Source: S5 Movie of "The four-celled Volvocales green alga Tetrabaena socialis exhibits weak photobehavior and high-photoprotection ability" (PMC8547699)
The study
The authors examine how T. socialis colonies, compared with single-celled Chlamydomonas reinhardtii, swim and respond to light. They also test cilia, eyespots and photosynthesis. A colony is four Chlamydomonas-like cells arranged in a square, each with two cilia and one eyespot.

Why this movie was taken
It accompanies tests of what the cilia of T. socialis can do, alongside experiments on detergent-treated, ATP-reactivated cilia. It shows a live, intact colony of strain NIES-571; no light flash or other stimulus is mentioned for this movie. Single panel, no fluorescent marker: the colony is bright on a black background, which fits the dark-field microscopy with dim red light used for other swimming recordings, but the imaging mode is not stated for this file. A printed clock runs from 00.00 to about 09.28, apparently in seconds; whether the last two digits are hundredths or video frames is not stated. Frame rate and scale are not given, and there is no scale bar.

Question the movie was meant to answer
How does an unstimulated colony swim over these seconds, and do its movement or the beating of its cilia change at any point?

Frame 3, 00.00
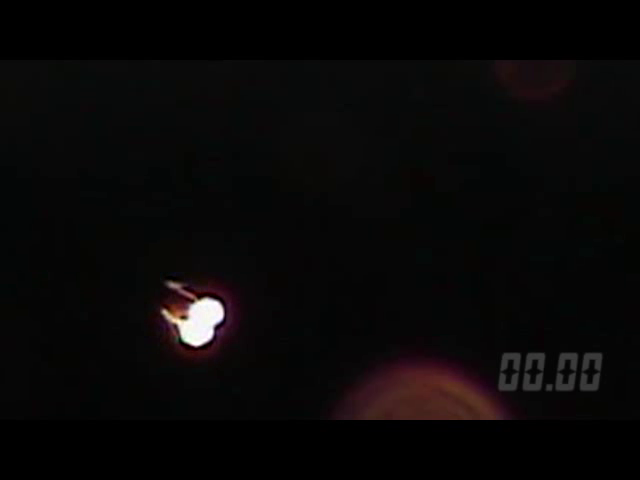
A Tetrabaena colony is four Chlamydomonas-like cells held in a square by their extracellular matrix, with eight cilia that must move the whole group. In Chlamydomonas, dynein motors burn ATP to bend the cilia in an asymmetric, breaststroke-like beat that pulls the cell forward, cilia leading. Calcium entering the cilia, for example after a sudden bright flash, switches them to a symmetric, undulating waveform that pushes the cell backward. The colony's cells have no known nervous link, so their cilia probably coordinate through shared fluid flow, the rigid connection between bodies and each cell's own signals. With no stimulus mentioned here, the question is whether the colony simply keeps swimming or whether its cilia change their beat spontaneously.

At the start the colony is intact and ciliated. Two cell bodies stand out, joined side by side, so the square is probably seen obliquely or edge-on with the other cells hidden or merged in the glare. Cilia extend from one face in at least two streaks, marking the anterior side; each streak may hold more than one cilium or be smeared by beating. One frame cannot show direction, speed or waveform, but if the colony is swimming forward, it should travel toward its ciliated face.

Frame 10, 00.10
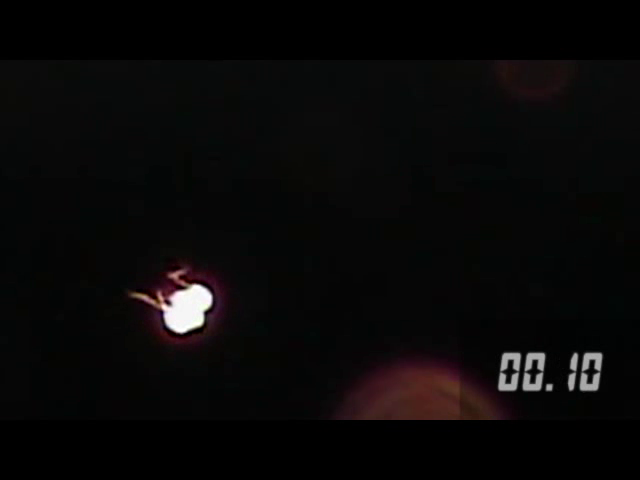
The colony is swimming forward: it advances toward its ciliated face by less than half its own width, with no backward step. Its cilia are therefore pulling it, as expected for an asymmetric beat. They alternate between long, fairly straight shapes, probably the start of a power stroke, and sharply bent shapes held near the cell bodies, consistent with recovery strokes. The waveform itself is not fully resolved.

The two visible ciliary groups repeatedly take opposite poses, one extended while the other is folded, so the cells are probably not beating in strict synchrony. That need not stop the colony, since the matrix joins their thrusts into one net push. At 00.10 the lower group separates into a long process and a shorter one, supporting more than one cilium per streak.

The clock's 00.03, 00.07, 00.10 steps suggest hundredths at about 30 frames per second, too slow to give a reliable beat frequency if these cilia beat at tens of hertz, as in Chlamydomonas.

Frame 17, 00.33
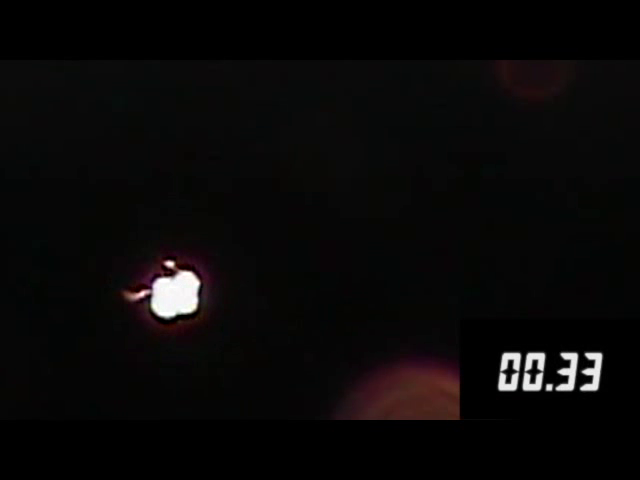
The colony keeps swimming forward, its cilia still pulling it. It advances about a third of its width toward the ciliated face in 0.23 s, with no pause or reversal. Both ciliary groups return repeatedly to long, nearly straight poses and to sharply folded ones, which fits alternating power and recovery strokes and gives no sign of a switch to a symmetric waveform.

The earlier emphasis on opposite poses needs softening: both groups are extended at 00.20 and 00.30 and both folded at 00.17 and 00.33, but they differ at 00.13 and 00.27. Their phase relationship therefore varies, or close timing is being sampled too sparsely to follow. Changes from straight to folded within one 0.03 s step are compatible with beating at tens of hertz.

The outline shifts from two prominent lobes to four, so the joined cells are coming into view as the colony rolls or tilts. Rotation while swimming is common in volvocine algae, but this small turn does not yet establish a steady spin.

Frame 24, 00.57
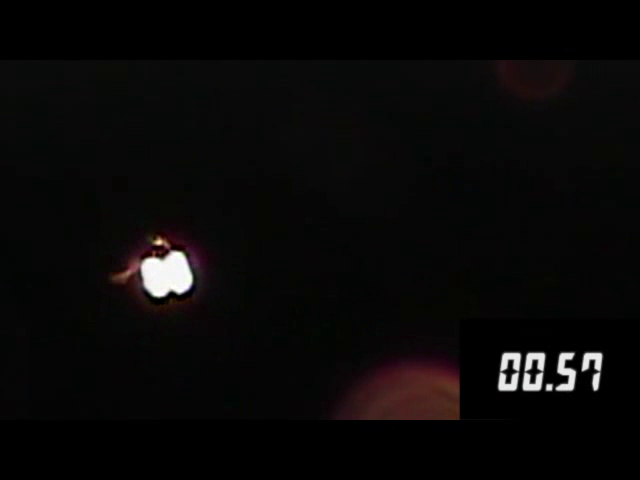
The colony keeps swimming forward under ciliary pull, covering a little under half its width in 0.24 s without pausing or backing up. That is similar to, or slightly faster than, the previous interval. The cilia still alternate between extended and folded shapes at the leading face, so nothing suggests the shift to a symmetric, backward-driving waveform.

The two visible groups are extended together at 00.37 and 00.53 and both bent at 00.57, but take opposite poses at 00.40 and 00.50. This again fits variable phase, or rapid beating sampled too sparsely. Steady travel despite these mismatches supports the idea that the rigidly joined cells sum their thrusts.

The anterior face also turns slightly, and the four-lobed outline resolves into two elongated bodies, probably as the colony continues to roll or tilt. Uneven pull between cells, or part of a helical path, could produce this turn; no full rotation is visible yet.

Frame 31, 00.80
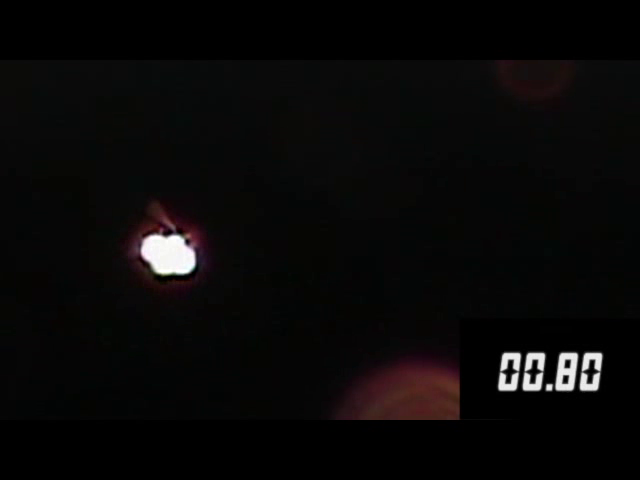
The colony keeps swimming forward under ciliary pull, covering a little over a third of its width in 0.23 s at about the earlier pace, with no pause or reversal. Its cilia still lead and its path follows the direction the anterior face has turned toward, so the turn has redirected swimming without interrupting it.

At 00.77 ciliary streaks spread to both sides of the anterior face, while at 00.60 and 00.80 visible cilia reach forward. Forward reach followed by sideways sweep fits the asymmetric, breaststroke-like beat, although single strokes are not resolved. Two strands separate at 00.63 and 00.73, probably two cilia of one cell or of neighbouring cells.

The two elongated bodies give way to a broader, several-lobed outline, so the colony is still rolling or tilting. This probably explains why the side group drops from view at 00.73 and 00.80; fast sweeping or loss of focus could also hide it, so it is not evidence of stopped cilia.

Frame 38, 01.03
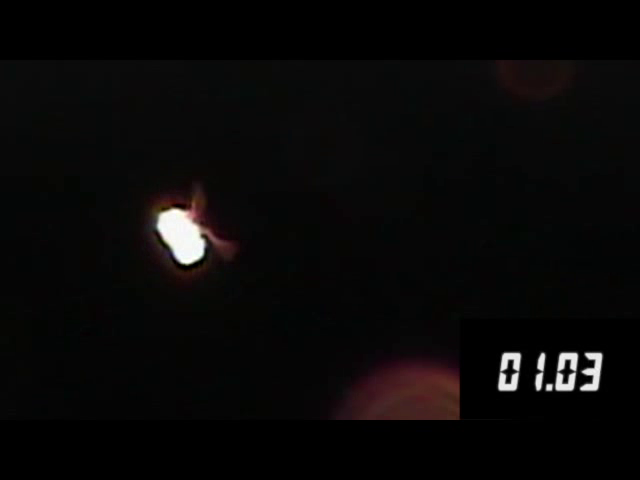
The colony keeps swimming forward under ciliary pull but turns more clearly, its anterior face swinging by roughly 40° in 0.23 s. It still advances a little over a third of its width, at about the earlier pace, and its path bends toward the new heading. It does not pause or back up, so this is steering during forward swimming. Unequal thrust across the anterior face, or a helical path, could produce the turn; the frames do not separate them.

The side ciliary group is visible again from 00.83 and long by 00.87, supporting the view that it had only been hidden or blurred. The other group arches close to the cell bodies at 00.87 and 00.97 while the side group is extended, then reaches forward at 01.00 as the side group hooks. These shapes still fit power and recovery strokes with variable phase. The several-lobed outline narrows to two joined lobes, so the colony is probably rolling or tilting as it turns.

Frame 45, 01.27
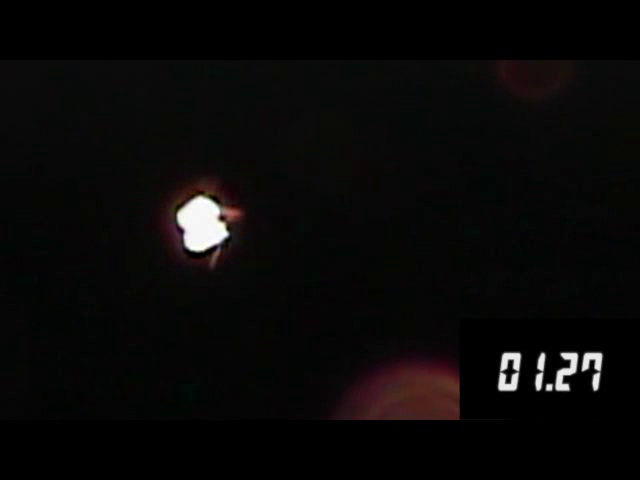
The colony keeps swimming forward under ciliary pull, advancing a little under half its length in 0.24 s at about the earlier pace, without a sustained pause or reversal. Its anterior face swings by perhaps 20–30°, although simultaneous rolling makes the angle uncertain. The two-lobed profile broadens and a third, angular lobe emerges by 01.23–01.27, so cells hidden behind the front pair are probably turning into view.

This orientation exposes more of the ciliary set: at 01.13 and 01.20 at least three streaks fan out from the anterior side, so the two "groups" followed earlier do not represent all the active cilia. One streak reaches forward at 01.20 while another is swept back along the flank; by 01.23 the visible cilia lie closer to the cells, and at 01.27 a thin one points past the lower cell. These poses fit different stages of power and recovery strokes, probably in several cells at once. Nothing indicates a switch to the symmetric waveform.

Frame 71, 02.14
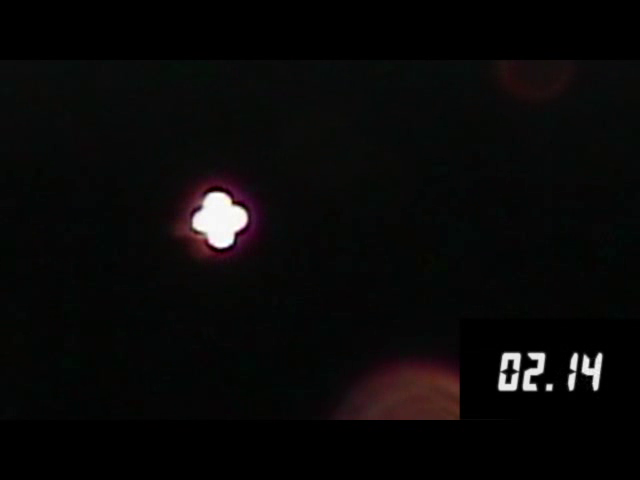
The colony finishes its turn, presents its square face, and then loses both its travel and its roll. From 01.40 all four cells show, and a central gap between them is visible from 01.57 to 01.84. This confirms that the earlier two-lobed outlines were this square seen from the side.

The colony drifts a little over a third of its width until about 01.70, decelerating all the way, then barely moves sideways. With its swimming axis now pointing largely toward or away from the viewer, travel in depth could hide some swimming, but the cell edges stay as sharp as before, so it has probably not gone far in depth. True slowing is therefore the likelier reading, although swimming up against the glass would look similar.

The square turns clockwise by roughly 60° between 01.27 and about 01.95, at nearly 100° per second, probably as the colony rolls about its swimming axis. Angled ciliary strokes could drive this roll. It then stops, so the net ciliary torque fades within about a quarter of a second of the sideways travel, which a colony still swimming freely in depth would not be expected to show. A long cilium projects from one notch until about 01.74; by 02.14 only diffuse streaks remain, probably because the cilia are foreshortened or out of focus. Their waveform cannot be judged in this view.

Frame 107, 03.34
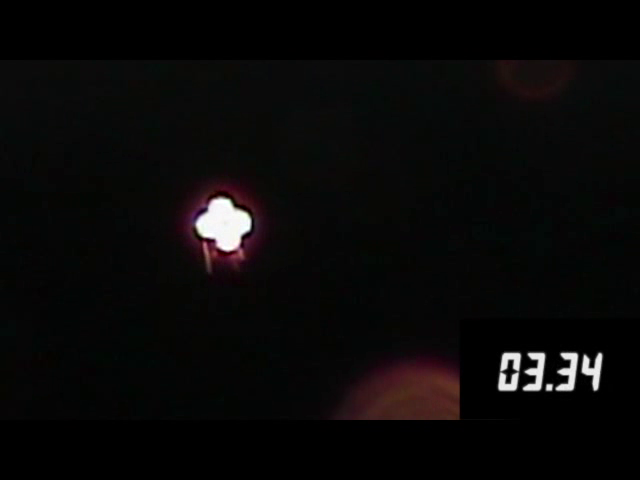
The colony has nearly stopped travelling, although its cilia remain active. Over 1.20 s it shifts by less than a fifth of its width, about a tenth of its early pace. It tilts from the square face to a two-lobed side view by 02.74–02.94, then back to the square by 03.34. With its anterior side partly in profile, forward swimming should have carried it visibly toward its cilia; it did not, and the cell edges stay sharp, so it has not left the focal plane either. The slowing is therefore real.

The cilia are long and straight at 02.54, kinked and wavy at 02.74, curled near the cells at 02.94 and extended again by 03.14. Between about 02.64 and 02.97 one cilium shows two opposite bends in several frames. That could reflect a changed waveform, but the colony's cilia also took zigzag shapes at 00.03–00.10 while it swam fast, so recovery strokes remain a good explanation. Weaker or poorly matched thrusts could stall and tilt the colony, as could contact with the glass. It makes no clear backward movement along its front-to-back axis, so a calcium-triggered switch to the symmetric waveform remains unproven.

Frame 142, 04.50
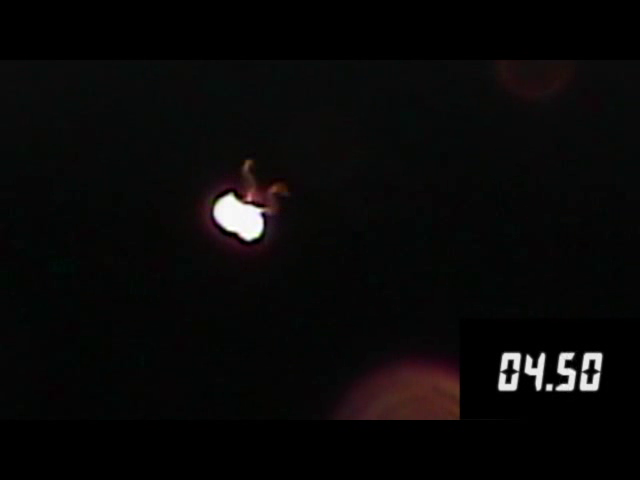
The colony is still almost stalled, but its cilia keep moving and are reorienting it. Its four cells stay nearly face-on until about 03.94, then merge into a two-lobed side profile by 04.50. Meanwhile the visible cilia shift from one edge to nearly the opposite one, most simply because the anterior face has tipped through the line of sight. The colony shifts only a little over a quarter of its width in 1.16 s. Its pace roughly doubles after 03.94, and this later drift is toward the newly exposed cilia, so a weak forward pull may be returning, although tilting could account for part of it.

The cilia now spend more time bent than in fast swimming, when they were straight in many frames. One on the edge carries two opposite bends at 04.14, 04.27 and 04.40, and at 04.50 one is S-shaped and held forward while its neighbour curls. Persistent double bends in cilia held forward make an undulating waveform possible, and Chlamydomonas does switch to it spontaneously for brief periods [PMC11621555]. However, similar zigzags appeared at 00.03–00.10 during fast swimming, where they fit recovery strokes, and this side view exposes bends that other views hide. Without backward swimming, a calcium-driven switch remains a guess.

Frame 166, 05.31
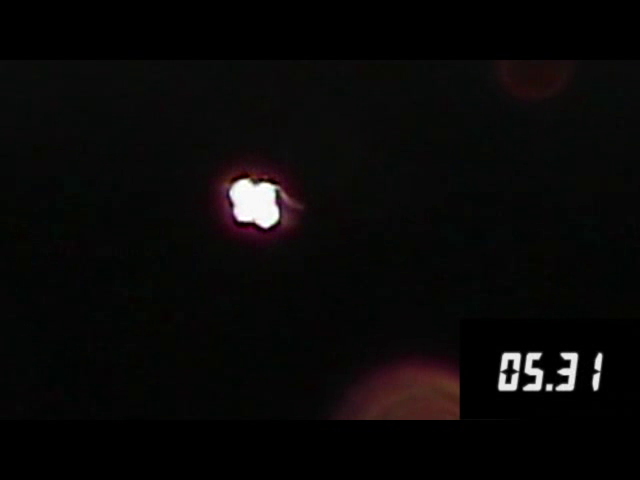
The colony is starting to travel again, toward its ciliated face, while tipping back to a face-on view. It moves a little over two fifths of its width in 0.81 s, averaging about a third of its early pace, and unevenly: about 20% of that pace at first, and about 40% by 05.31. The drift therefore probably reflects a returning forward pull, although tilting can also shift the outline. Without backward travel, there is still no sign of sustained reverse thrust.

The two-lobed profile gains a third lobe by 04.90 and becomes the four-cell square by 05.31, so the anterior face is turning into the line of sight again. Unequal ciliary forces could drive this repeated reorientation; contact with the glass remains possible.

The cilia stay active: one is hooked beside a straight one at 04.64, another is wavy at 04.77, and a straight one returns at 05.17 as the colony gains speed. This mixture weakens the case for a uniform, lasting switch to the undulating waveform, though brief or cell-by-cell changes remain possible. The fewer cilia visible later probably reflect the tilt.

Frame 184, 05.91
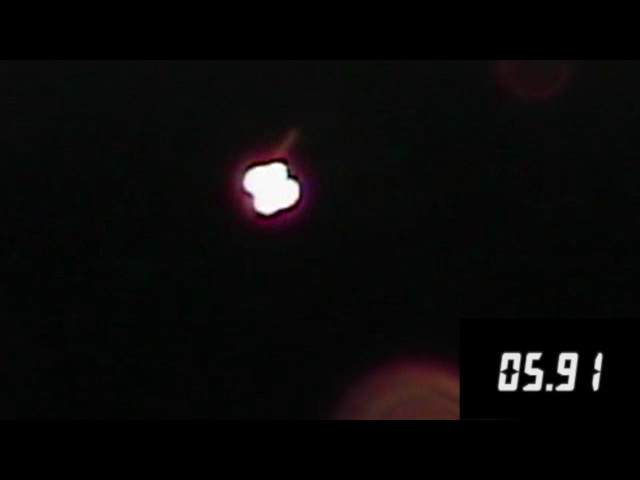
The colony is now swimming slowly forward while rolling steadily about its front-to-back axis. With the four-cell square nearly face-on throughout, its lobes turn clockwise by about 65° in 0.60 s, a little over 100° per second and without slowing. Angled ciliary strokes probably supply this torque: other T. socialis colonies rotate as they swim with their cilia in front [PMC3859500], and the related 16-celled Gonium spins at a similar rate, about 0.4 turns per second [PMC7616084]. The roll matches the rate and direction of the clockwise turn at 01.27–01.95, but the colony has tipped since then, so the same apparent direction need not mean the same handedness.

The colony also drifts a little under half its width, somewhat faster than in the last interval but still well below its early pace. Motion in depth could hide some swimming in this view, although the cell edges stay sharp. It shows no backing up.

The cilia remain active: one beside a cell is curved at 05.31 and hooked at 05.41, while faint ones project from another edge from 05.61. At 05.91 a long, straight cilium points roughly along the drift, consistent with forward pull. No undulating waveform is evident, although most cilia are too faint to judge.

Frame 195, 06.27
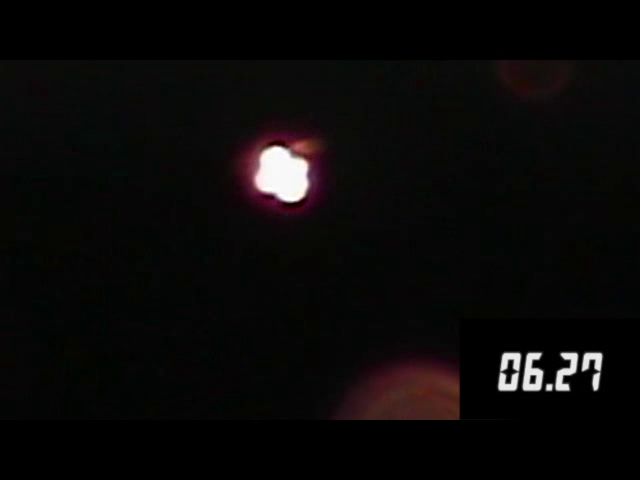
The colony is regaining speed while it keeps rolling. It covers about a third of its width in 0.36 s, but barely moves until 06.04 and makes most of the distance afterwards. That later pace is roughly 70% of its early swimming, and the drift is toward the edge with visible cilia, so it fits returning forward pull rather than reversal.

The four lobes turn clockwise by about 45°, steadily and a little faster than in the last interval, so travel and roll are now both active, as expected when angled strokes pull and spin the colony together. The cell edges begin to blur near the end, so the colony is also starting to leave the focal plane, and part of its swimming is now probably in depth.

One cilium is caught alternately long and short in successive frames from 05.91 to 06.24, so it is beating rather than held still. Power and recovery strokes sampled at about 30 frames per second would produce this alternation. No undulating waveform is visible.

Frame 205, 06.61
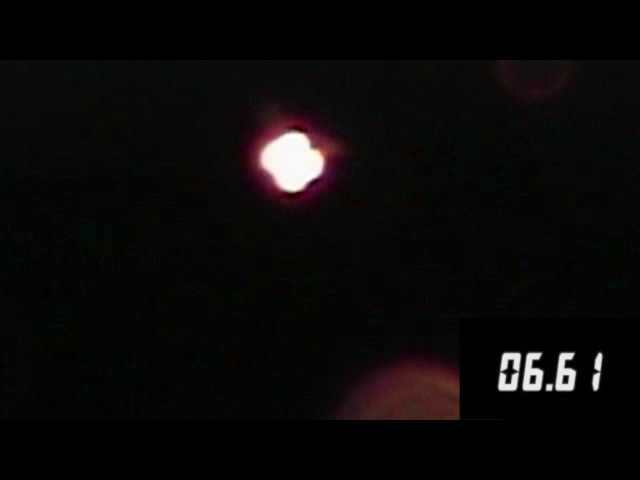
The colony keeps rolling and pulling itself forward, and it is now also moving in depth. After a brief lull until about 06.37 it drifts toward its visibly ciliated edge, covering a little over a quarter of its width by 06.61, at the same pace as its burst before 06.27. The returning forward pull has therefore held, apart from a lull of about a tenth of a second. It does not back up.

The outline swells and its edges blur markedly through the interval. Blur can come from either side of the focal plane, so the direction is unknown, but the colony is clearly leaving focus, and its sideways drift understates its true speed.

The four-cell square turns clockwise by about 30°, nearly as fast as before, so the net ciliary torque also persists.

The cilia remain active. Faint streaks project from both sides of the leading edge, carried round with their cells, and vary in length from frame to frame. This fits continued beating, but they are too blurred to reveal the waveform.

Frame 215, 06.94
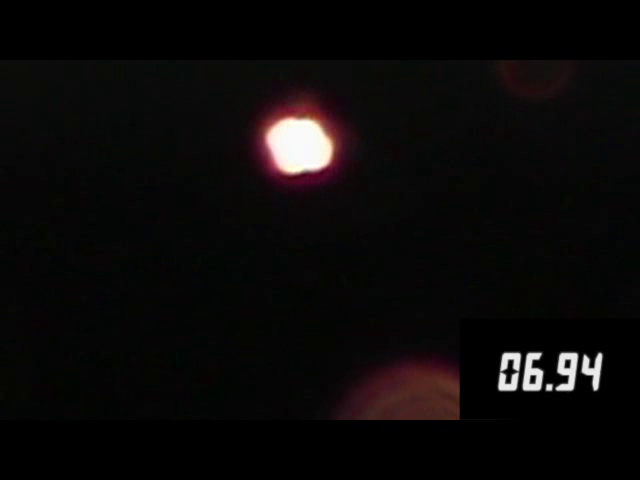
The colony keeps swimming forward while rolling, at about 60% of its early sideways pace and without the lull seen before. It covers about a third of its focused width in 0.33 s. The drift is toward an edge where cilia project, and it never backs up, so reverse thrust remains unsupported.

The four-cell square turns clockwise by roughly 20–30°, a slower roll than before. Its lobes merge into a broader, softer outline by 06.94, mainly because the colony has moved further out of focus; slight flattening suggests some tilt as well. Swimming obliquely into depth would combine this blur with the reduced sideways travel, so the true speed is probably higher than the drift shows.

The faint cilia between two neighbouring cells are carried round with them: diffuse at 06.67–06.71, extended along the drift at 06.77–06.87, then shorter by 06.94. The streak in the neighbouring notch shortens and hooks at 06.67, then largely disappears. Continued beating would produce these changes, but defocus also hides cilia, and no waveform can be read.

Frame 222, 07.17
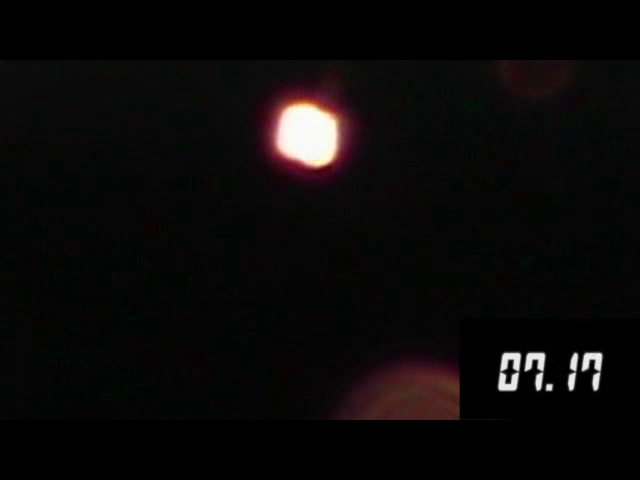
The colony keeps rolling clockwise and swimming forward. It covers about a quarter of its focused width in 0.23 s, fastest between 06.97 and 07.07 and slower, but not stopped, afterwards. Averaged over the interval this is about two thirds of its early sideways pace. The travel is toward the edge with visible cilia and never reverses, so forward thrust persists, and because the colony is still well out of focus, some of it may be directed into depth.

The notches between neighbouring cells turn by roughly 30°, faster than in the last interval, so the cilia still supply both thrust and torque. The outline becomes more compact and its lobes are hard to separate, mostly through blur, so the colony has not tipped to a side view.

The faint cilia at the leading notch extend at 07.01, become short or faint by 07.07, then project again by 07.14–07.17, carried round with their cells. This fits continued beating, but the waveform is unreadable.

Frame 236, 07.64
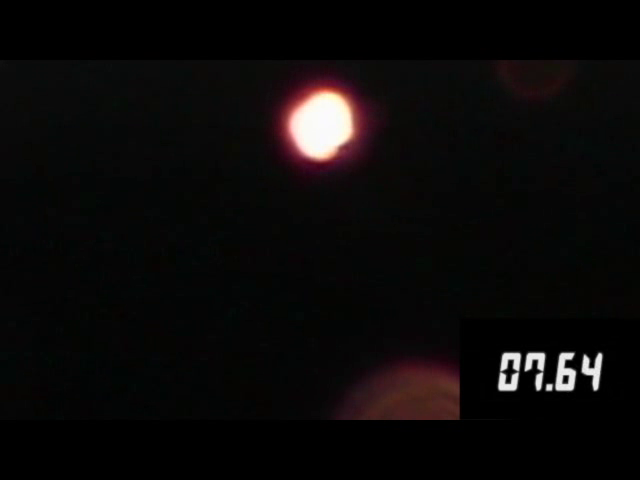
The colony's travel and roll now weaken together after about 07.34, so its cilia are probably supplying less net thrust and torque, although a change in tilt or swimming in depth could contribute. It moves about a third of its focused width in 0.47 s; the first part keeps the previous pace, then it slows to roughly a quarter of its early speed. The drift starts toward the notch where cilia projected at 07.17 and never reverses, so weakening forward pull fits better than backward swimming.

The four-cell square turns clockwise by roughly 30° up to 07.34, then perhaps another 10–15°. Later, one notch between neighbouring cells hardly changes position while the opposite side becomes rounder and more lopsided, which suggests that tipping is taking over from pure roll. As in the stop at 01.70–01.95, roll and travel fade at nearly the same time, as expected if the same strokes drive both.

The colony remains strongly out of focus, so its cilia are mostly lost from view after 07.17, leaving at most faint haze beside the cells by 07.47–07.64. Neither a pause nor a changed waveform can be inferred.

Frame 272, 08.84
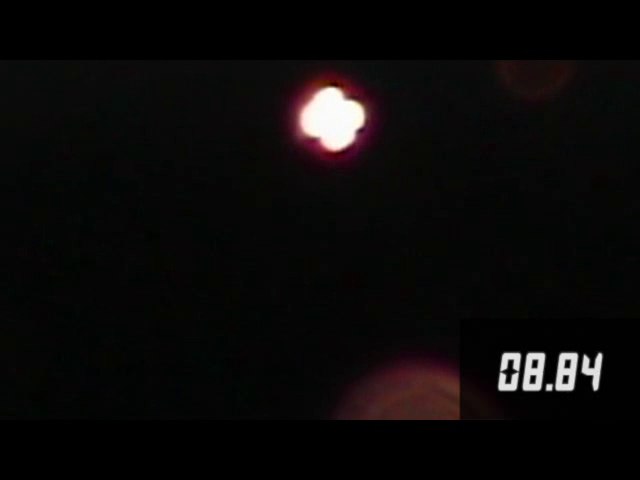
The colony has nearly stalled in the plane of view again, and its ciliary forces mainly tip and turn it. It moves only about a fifth of its width in 1.20 s, mostly before 08.04, with no clear backward travel in this plane. The square foreshortens to an oblong side profile by 08.04–08.24, then tips back until all four cells show by 08.84. This tilting resembles the stall between 02.14 and 03.34.

The colony also moves in depth. Its outline is most blurred around 07.9, then sharpens steadily to 08.84, so it is coming back toward the focal plane. Tipping could have turned its front back that way, or it could have been pushed backward for a while; the view does not show which.

At 08.04–08.24 a diffuse fan extends from one long side of the profile, probably out-of-focus beating cilia marking the anterior face. Forward swimming should be visible in that pose, yet the colony barely advances toward the fan, so weak net thrust probably contributes to the stall. The profile's long axis also swings clockwise by perhaps 30°, consistent with uneven pull.

The cilia are no longer distinct by 08.84, probably because they point along the line of sight or lie behind the cells. Neither a ciliary pause nor a waveform change can be inferred.

